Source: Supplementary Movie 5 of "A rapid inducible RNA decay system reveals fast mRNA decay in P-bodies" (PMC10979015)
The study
The authors built a system in which adding rapamycin joins an RNA decay factor (SMG7C, fused to FRB) to a chosen mRNA carrying MS2 stem loops, through an FKBP-tagged coat protein. They use it to study how mRNA and P-bodies (cytoplasmic RNA-protein granules) relate, with and without stress.

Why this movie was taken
It is a control with sodium arsenite (200 µM, oxidative stress) but no rapamycin, so the decay factor is not joined to the mRNA. The cells are mouse embryonic fibroblasts whose endogenous beta-actin (ACTB) mRNA carries 24 MS2 sites. Left panel: eGFP-DDX6 (green), marking P-bodies. Middle: FKBP-HaloTag-tdMCP with a far-red Halo dye (magenta), the coat protein that binds the tagged ACTB mRNA; unbound protein also fluoresces. Right: merge. Live imaging, maximum projections with background subtracted, one frame every 5 min; the printed clock (read as h:min) runs from 00:00 to 03:00. The time of arsenite addition relative to 00:00 and the scale are not given.

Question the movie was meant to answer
Does arsenite alone change the ACTB mRNA signal at P-bodies over time?

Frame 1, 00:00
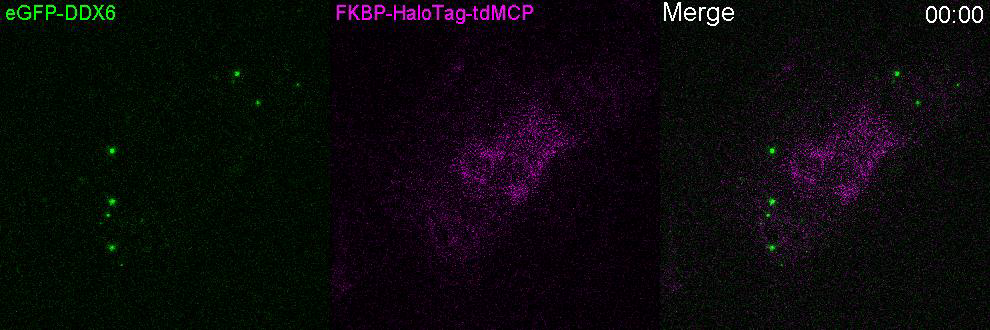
This fibroblast keeps its translationally repressed mRNAs partly in P-bodies, cytoplasmic condensates of RNA and protein that DDX6, a DEAD-box helicase, helps assemble through contacts with repressors and decapping factors. In other work P-bodies hold mostly AU-rich, poorly translated mRNAs (PMC6944446), and under 1% of β-actin mRNA touches them in a human cell line, with or without arsenite (PMC3088712). Arsenite can change that balance: oxidative stress typically triggers eIF2α phosphorylation, ribosomes run off, and the released mRNAs can enter stress granules, which often dock on P-bodies. Without rapamycin, the FKBP on the coat protein has no link to FRB-SMG7C, so any ACTB gathering here would not come from that tether.

At the start, the cell is elongated and already has P-bodies: DDX6 is concentrated in a handful of compact foci of unequal brightness, lying in the outer cytoplasm towards both ends of the cell, over only a faint dispersed pool. The coat protein is spread through the cell, densest in the thick central region, probably around and over the nucleus, and it forms no distinct granules. None of the DDX6 foci carries a matching coat-protein spot, so ACTB mRNA is not detectably enriched in P-bodies. Because unbound coat protein also fluoresces, this haze could hide single mRNAs. Whether arsenite has begun to act cannot be judged yet.

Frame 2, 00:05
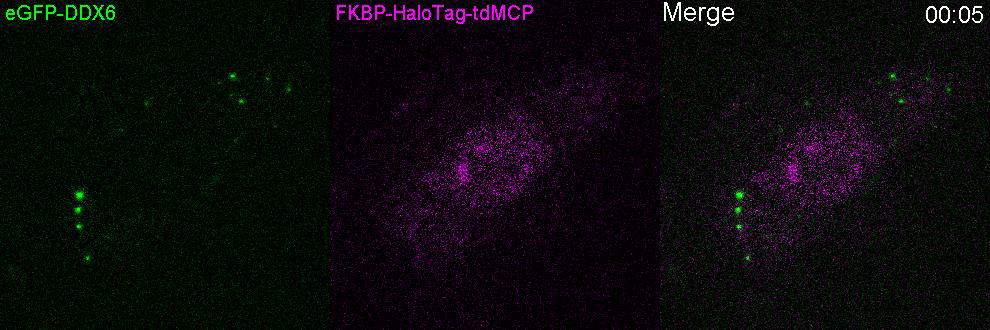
The P-bodies are being carried through the cytoplasm while keeping their composition: DDX6 stays in compact foci, and none gains a coat-protein spot, so ACTB mRNA still shows no detectable recruitment. The group at one end of the cell now lies farther out and in a tighter row, while those at the other end have shifted less. This uneven movement argues against stage drift alone and probably reflects cytoplasmic flow, cytoskeletal transport or a change in cell shape. At five-minute sampling, individual P-bodies cannot be matched with confidence, so the bright focus heading the row could be a fusion product, a grown P-body or simply one that moved.

A few additional faint DDX6 foci are visible, perhaps small P-bodies assembling, though they are close to the noise. The coat protein has redistributed into a more rounded central mass with a denser patch on one flank. That patch lacks DDX6 and is too broad and diffuse to call a stress granule; changing cell thickness could produce it. A response to arsenite is not yet evident.

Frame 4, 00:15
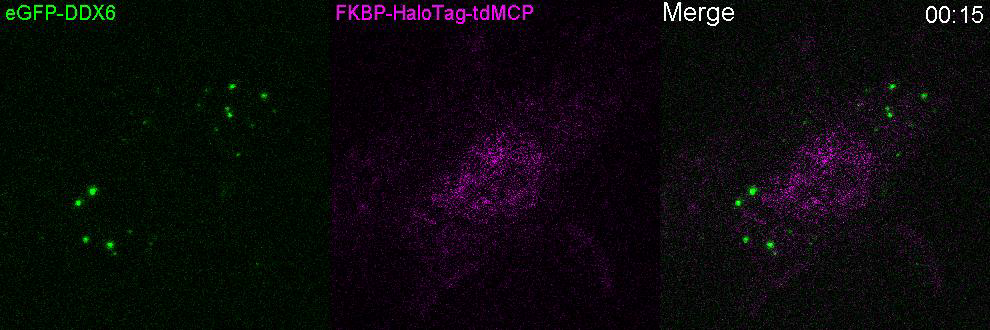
The fibroblast is starting to widen: its elongated outline, traced by the coat-protein haze, spreads sideways and becomes about a quarter broader across its short axis. The faint coat-protein arcs that appear at the periphery lie along these new extensions, so they are probably this cell's own advancing or ruffling margins; they do not establish mRNA transport.

The P-bodies stay mobile but separate, and ACTB mRNA still does not detectably join them: no bright DDX6 focus gains a clear, lasting coat-protein spot. The row at one end has loosened into a spread-out group, so it was a passing arrangement rather than a fixed structure. The outermost focus there now looks brighter and has a faint companion beside it that has not visibly merged. It could be growing by recruiting DDX6 and repressed mRNA, although another P-body may have taken its place between frames. More small foci are discernible at the opposite end, consistent with modest assembly, perhaps as mRNAs leave ribosomes under arsenite, but their brightness is close to the flicker. The dense coat-protein patch seen earlier has faded and the dense areas now lie elsewhere, which argues against a stable stress granule.

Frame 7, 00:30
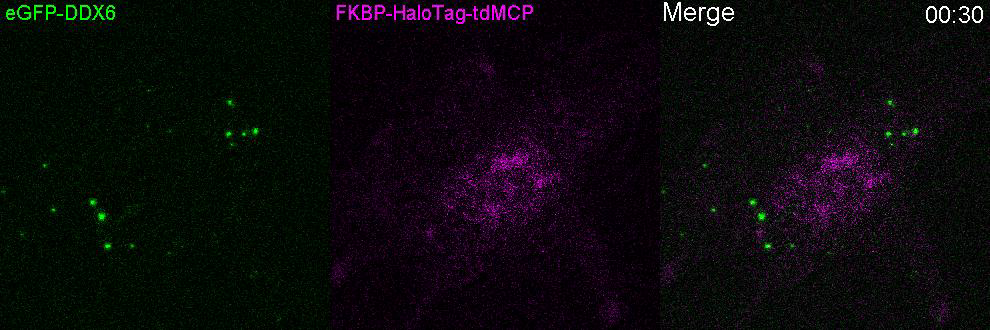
The P-bodies stay separate from detectable ACTB mRNA while their two groups approach each other, shortening the distance between them by roughly a tenth. The change is stepwise at one end, where scattered foci close into a tight cluster, and modest at the other. Opposite ends converging rules out simple stage drift. The cell as a whole is not shrinking: it keeps its broadened outline and long lateral extensions, while the coat protein's extension from the central mass along the original long axis fades. Cytoplasm and P-bodies are therefore probably being redistributed as the cell changes shape, by cytoskeletal flow, transport or local contraction. One bright P-body among a group of four is missing at the end, so it may have fused with a neighbour, dimmed or moved off, and no merger is visible.

Small foci around the compacting cluster have not accumulated, which weakens my earlier suggestion of new assembly there. Faint ones do persist farther out at the opposite end, within the widened cell outline. Coat protein forms a denser band and flank patch in the central mass, and a faint patch near the P-bodies, but none overlaps DDX6. Such patches have been short-lived, so they are not evidence of stress granules.

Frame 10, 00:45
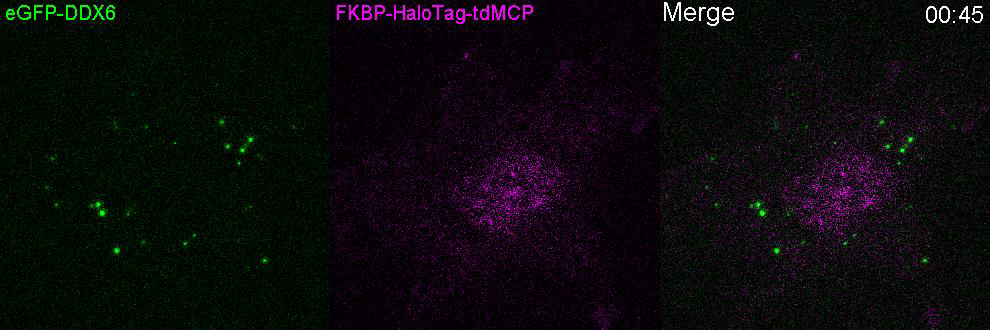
DDX6 now marks more P-bodies, and ACTB mRNA still does not detectably join them. Small foci have become discernible in the previously sparse cytoplasm beside the central mass. A more distant one, first faint, brightens over successive frames as it shifts inward. Their persistence revives the idea of modest assembly, perhaps from mRNAs leaving ribosomes under arsenite, though arrival from elsewhere in the cell remains possible.

The established P-bodies stay distinct: two bright ones at one end change their relative positions and sit almost touching without visibly merging, with a faint third beside them. At the other end, the cluster rearranges and a weak member brightens. The two groups keep closing on each other at nearly the earlier pace, mainly because the cluster keeps moving inward. Meanwhile the cell outline goes on enlarging slightly, so the P-bodies move in without a general withdrawal of the cell edge; cytoskeletal transport or internal flow are the likelier causes.

The coat protein's dense band has dispersed, leaving a more even, oval central mass, again arguing against stable stress granules. A tiny bright spot within it lacks DDX6; it could be an ACTB transcription site if that region is nucleus, but one frame cannot separate this from noise.

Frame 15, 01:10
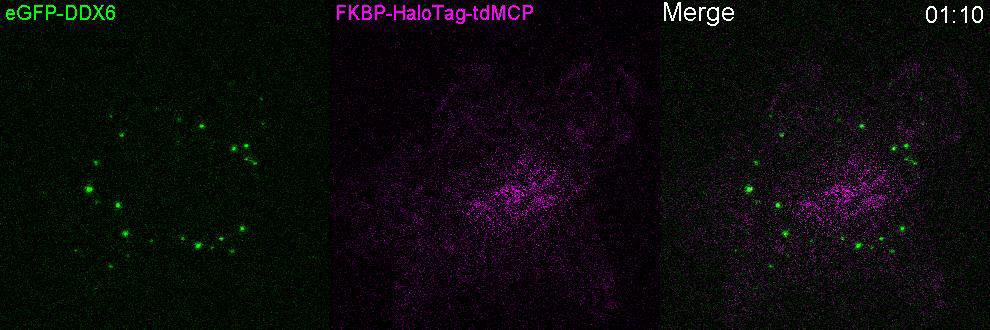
The P-bodies redistribute from two end groups into a loose ring around the coat-protein-rich centre, probably the nuclear region, and still recruit no detectable ACTB mRNA. Along the previously sparse flank, DDX6 foci become more numerous, and one strengthens unevenly into a bright P-body. This supports modest assembly or growth under arsenite, with repressed mRNA leaving ribosomes as a plausible source. Inward movement also contributes: some faint outlying foci are lost as others appear closer in, so not every ring member need be new. The cell outline enlarges until about 00:55 and is still broad at 01:10, so edge retraction alone does not explain the inward shift; the ring also reflects a cell that has changed from elongated to broad, with cytoplasm now on all sides of the centre.

Two P-bodies that had been almost touching rotate around each other and then separate around 01:00, showing that contact did not commit them to fusion.

The coat protein's central mass becomes narrower and more elongated, while faint arcs along one side mark this cell's moving margins. The tiny bright spot suggested earlier as a possible transcription site did not persist, so noise is likelier. Another speck recurs at the edge of the mass at 00:50–01:00 without DDX6 and is then lost; its nature is unclear.

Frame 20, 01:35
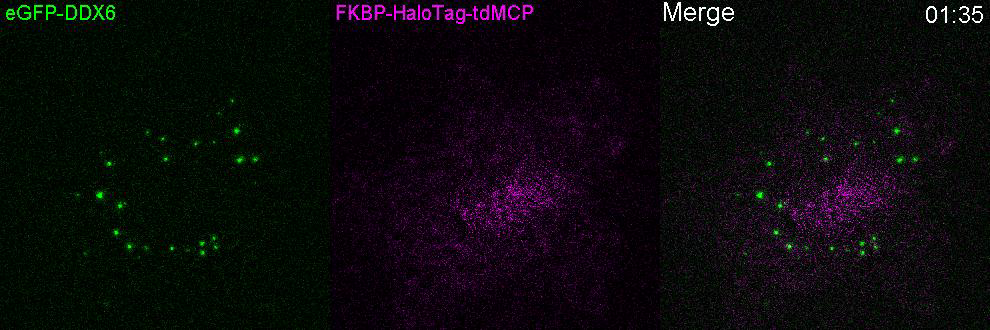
The P-body ring keeps tightening around the coat-protein-rich centre: its overall spread falls by about a tenth over these 25 minutes, alongside local rearrangement. DDX6 foci also go on strengthening, with the number of brighter ones highest around 01:20–01:30, so growth or assembly continues into this interval before levelling. On the flank opposite the crowded one, several foci move closer to the central mass and remain discernible, supporting lasting P-bodies there, whether assembled locally or carried in. Along the crowded side, scattered foci gather into a tight group by 01:30, then resolve into four separate foci, again showing that crowding need not lead to fusion. Elsewhere, three closely aligned foci become two, one of them brighter. This could be a fusion, but overlap in the projection would look the same.

ACTB mRNA still shows no clear recruitment. A few P-bodies look slightly mixed with coat protein in the merge, but the coat-protein signal alone shows no lasting spots there, so chance overlap with the haze is likely. A dense patch at one tip of the central mass lasts only until about 01:20, and the marginal arcs fade, probably as protrusions flatten or withdraw.

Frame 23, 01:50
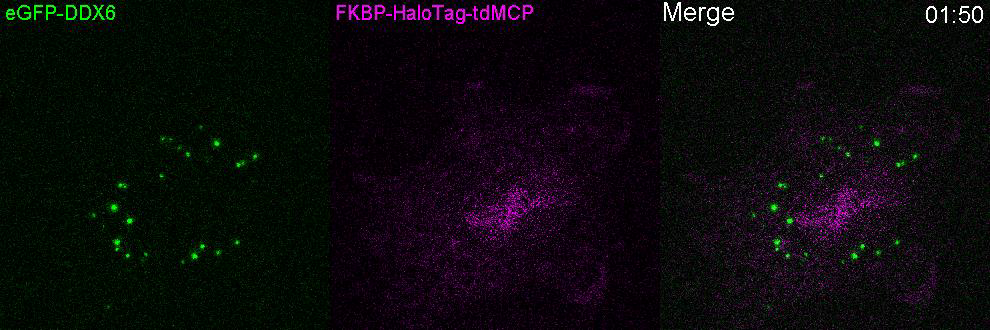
The P-bodies are still being drawn inward. The bright P-body on one side of the ring moves steadily towards the centre over all three intervals, and those at one end follow more gradually, while the group on the opposite flank spreads along the ring. There, a crowded set at 01:40 gives way by 01:45 to fewer foci, one clearly brighter and still so at 01:50. That persistence makes fusion plausible, though DDX6 recruitment or overlap in projection could also explain it. Elsewhere, close doublets appear, showing approach or separation without clear merging.

ACTB mRNA still does not detectably enter P-bodies: even a brightening one at the tip of the coat-protein mass has no matching spot. That mass condenses into a narrower, bent shape, too irregular to read confidently as nucleus; thick perinuclear cytoplasm may contribute. Curved coat-protein bands return at the periphery, along this cell's own outline, so they are probably renewed ruffling of its margins.

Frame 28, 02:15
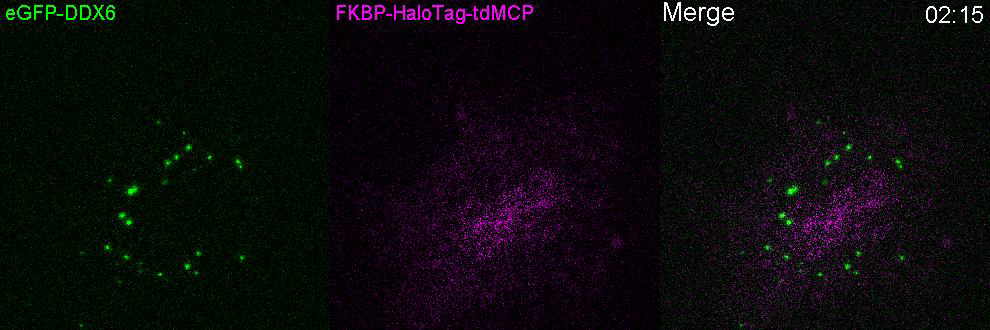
The P-bodies keep reorganising by contact rather than by visible gain of ACTB mRNA. On one flank, the brightest P-body meets its neighbour: they are separate at 02:10, then share one bright, elongated outline at 02:15. This is a good fusion candidate, since condensates in early coalescence look stretched before rounding up, but tight docking or overlap in projection would look the same. Just beside it, two P-bodies converge by 02:10 and stay distinct. At the other end, two foci appear as one at 02:05, then resolve into a doublet again, so an apparent single body can be only temporary contact or overlap. That makes my earlier fusion readings less secure.

The number of P-bodies shows no clear rise, so the earlier hint of assembly does not continue here. The coat protein's bent central mass spreads into a longer, less dense band, and the peripheral arcs fade after 01:55, probably as ruffles flatten. No coat-protein spot matches the DDX6 foci, even the enlarged one, so arsenite alone still brings no detectable ACTB recruitment.

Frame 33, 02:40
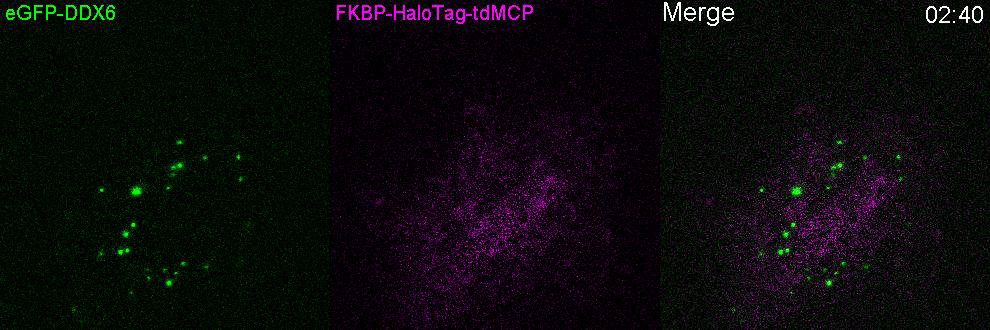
The largest P-body now behaves like the product of a real fusion. The elongated body formed at 02:15 never splits again over five frames; it loses most of its stretch by 02:20 and is nearly round from about 02:30, and it stays the brightest focus, holding more DDX6 signal than the larger partner had before contact. Persistence, rounding and pooled content fit liquid-like coalescence driven by surface tension, and make docking or chance overlap less likely. Most of the relaxation takes no more than one five-minute interval, so its true rate is not resolved.

Its neighbours show that contact alone is not enough: the adjacent pair turns around itself, nearly touches at 02:35 and separates by 02:40. Two P-bodies farther along converge into a close doublet, and a row of three at the other end folds into a tight cluster, both with members still resolvable. Local cytoplasmic flow or cytoskeletal motion probably brings them together. No sustained rise in number is clear.

The coat protein's central band becomes more diffuse, without forming granules, and the cell outline goes on shrinking slowly. Even the enlarged P-body has no matching coat-protein spot, so merging under arsenite brings no detectable ACTB mRNA enrichment.

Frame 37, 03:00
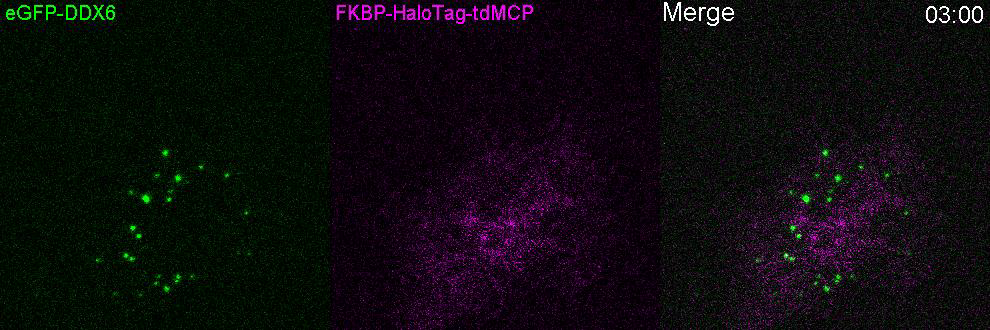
The P-bodies finish the three hours still reorganising around the coat-protein-rich centre, without clear recruitment of ACTB mRNA. The body formed by the likely fusion stays single and brightest, strengthening that reading. A small P-body closes more than half its distance to it, mostly between 02:50 and 02:55, but remains separate.

Two neighbouring pairs turn in the same direction without merging, suggesting that shared cytoplasmic flow or cytoskeletal motion carries them. The tight cluster at one end resolves into separate foci, while small foci at the other gather near a brighter P-body. No sustained rise in number is evident, and the ring of P-bodies is at its tightest.

Coat protein remains diffuse and changes in patchiness. A few flank P-bodies look mixed with it at 02:55–03:00, but the background of both markers jumps in exactly these two frames, even outside the cell, so this is not evidence of recruitment; the apparent spots do not persist either. Overall, arsenite without rapamycin produces no detectable lasting ACTB enrichment at P-bodies. Weak or single-mRNA association could remain hidden, and the movie has no independent readout of the stress response.

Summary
P-bodies are condensates of repressed mRNA and protein organised partly by DDX6. Arsenite typically blocks translation initiation, releasing mRNAs from ribosomes. Without rapamycin, the coat protein cannot couple ACTB mRNA to SMG7C, so any gathering would have to come from stress or the cell itself.

At 00:00, DDX6 marks about seven clear P-bodies towards opposite ends of an elongated fibroblast. Within about 20 minutes the cell starts to broaden; its outline grows by roughly a third until about 00:55, then slowly shrinks back. Meanwhile the two P-body groups close on each other, and by 01:10 roughly twenty foci form a loose ring around the coat-protein-rich centre, which keeps tightening to the end. Both assembly or growth and inward movement contribute to the ring. The number of bright foci levels off from about 01:25, while P-bodies keep pairing and separating. Two meet at 02:15 as an elongated body that is nearly round by about 02:30 and remains single and brightest at 03:00, probably a fusion. The coat protein stays diffuse, changing from a compact central mass to a narrower band, then a broader haze, without lasting granules.

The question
In this cell, arsenite alone produces no detectable, lasting change in ACTB mRNA signal at P-bodies. Averaged over all DDX6 foci, coat protein exceeds its surroundings by only about a quarter of the haze's own fluctuation. This slight excess is there from the first frames and does not grow; its origin (leakage, haze or a few mRNAs) is unknown. The enlarged body has none. In three sister movies of the study, presumably with rapamycin, the same comparison finds coat-protein spots on P-bodies within 10–15 minutes, averaging two to eleven times the fluctuation, including after arsenite pre-treatment. The mixing in the merge at 02:55–03:00 coincides with a background jump across both markers.

The movie answers partly: it argues against strong recruitment, but not against weak contact. In human U2OS cells a higher arsenite dose raised the share of P-bodies touching β-actin mRNA from 48% to 72%, while under 1% of that mRNA was involved (PMC3088712); contacts so sparse could hide in this haze. It shows one cell, with unknown arsenite timing, no independent stress readout and no untreated comparison, so P-body changes cannot be assigned to arsenite.

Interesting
First, bright P-bodies roughly triple by about 01:25, then plateau. Arsenite also raises P-body number before stress granules form in U2OS cells (PMC10978804). Newly released mRNAs might nucleate or enlarge them until supply or DDX6 becomes limiting. The increase is fairly secure, its cause uncertain, since foci may enter from elsewhere or brighten past detection. Faster volumetric imaging with a translation reporter, with and without arsenite, would test this.

Second, P-bodies converge around the cell centre, their spread falling by about 40% over three hours. In the first hour the cell outline is expanding, so edge retraction cannot be the whole cause then; later the edge does withdraw and may contribute. Dynein transport, internal actomyosin flow or the change from elongated to broad shape could act. The movement is clear; its mechanism is a guess. Cell-edge and microtubule markers, with dynein or myosin inhibition, would separate these.

Third, P-bodies often touch yet separate, as a pair does around 01:00, whereas the 02:15 pair apparently coalesces, pooling its DDX6 and rounding mostly within five minutes. A surface barrier, tethering or differing material state might limit fusion. Selective fusion is moderately supported, but projection can mimic contact. Fast three-dimensional imaging, photoconverting one partner to follow mixing, and FRAP would test it.

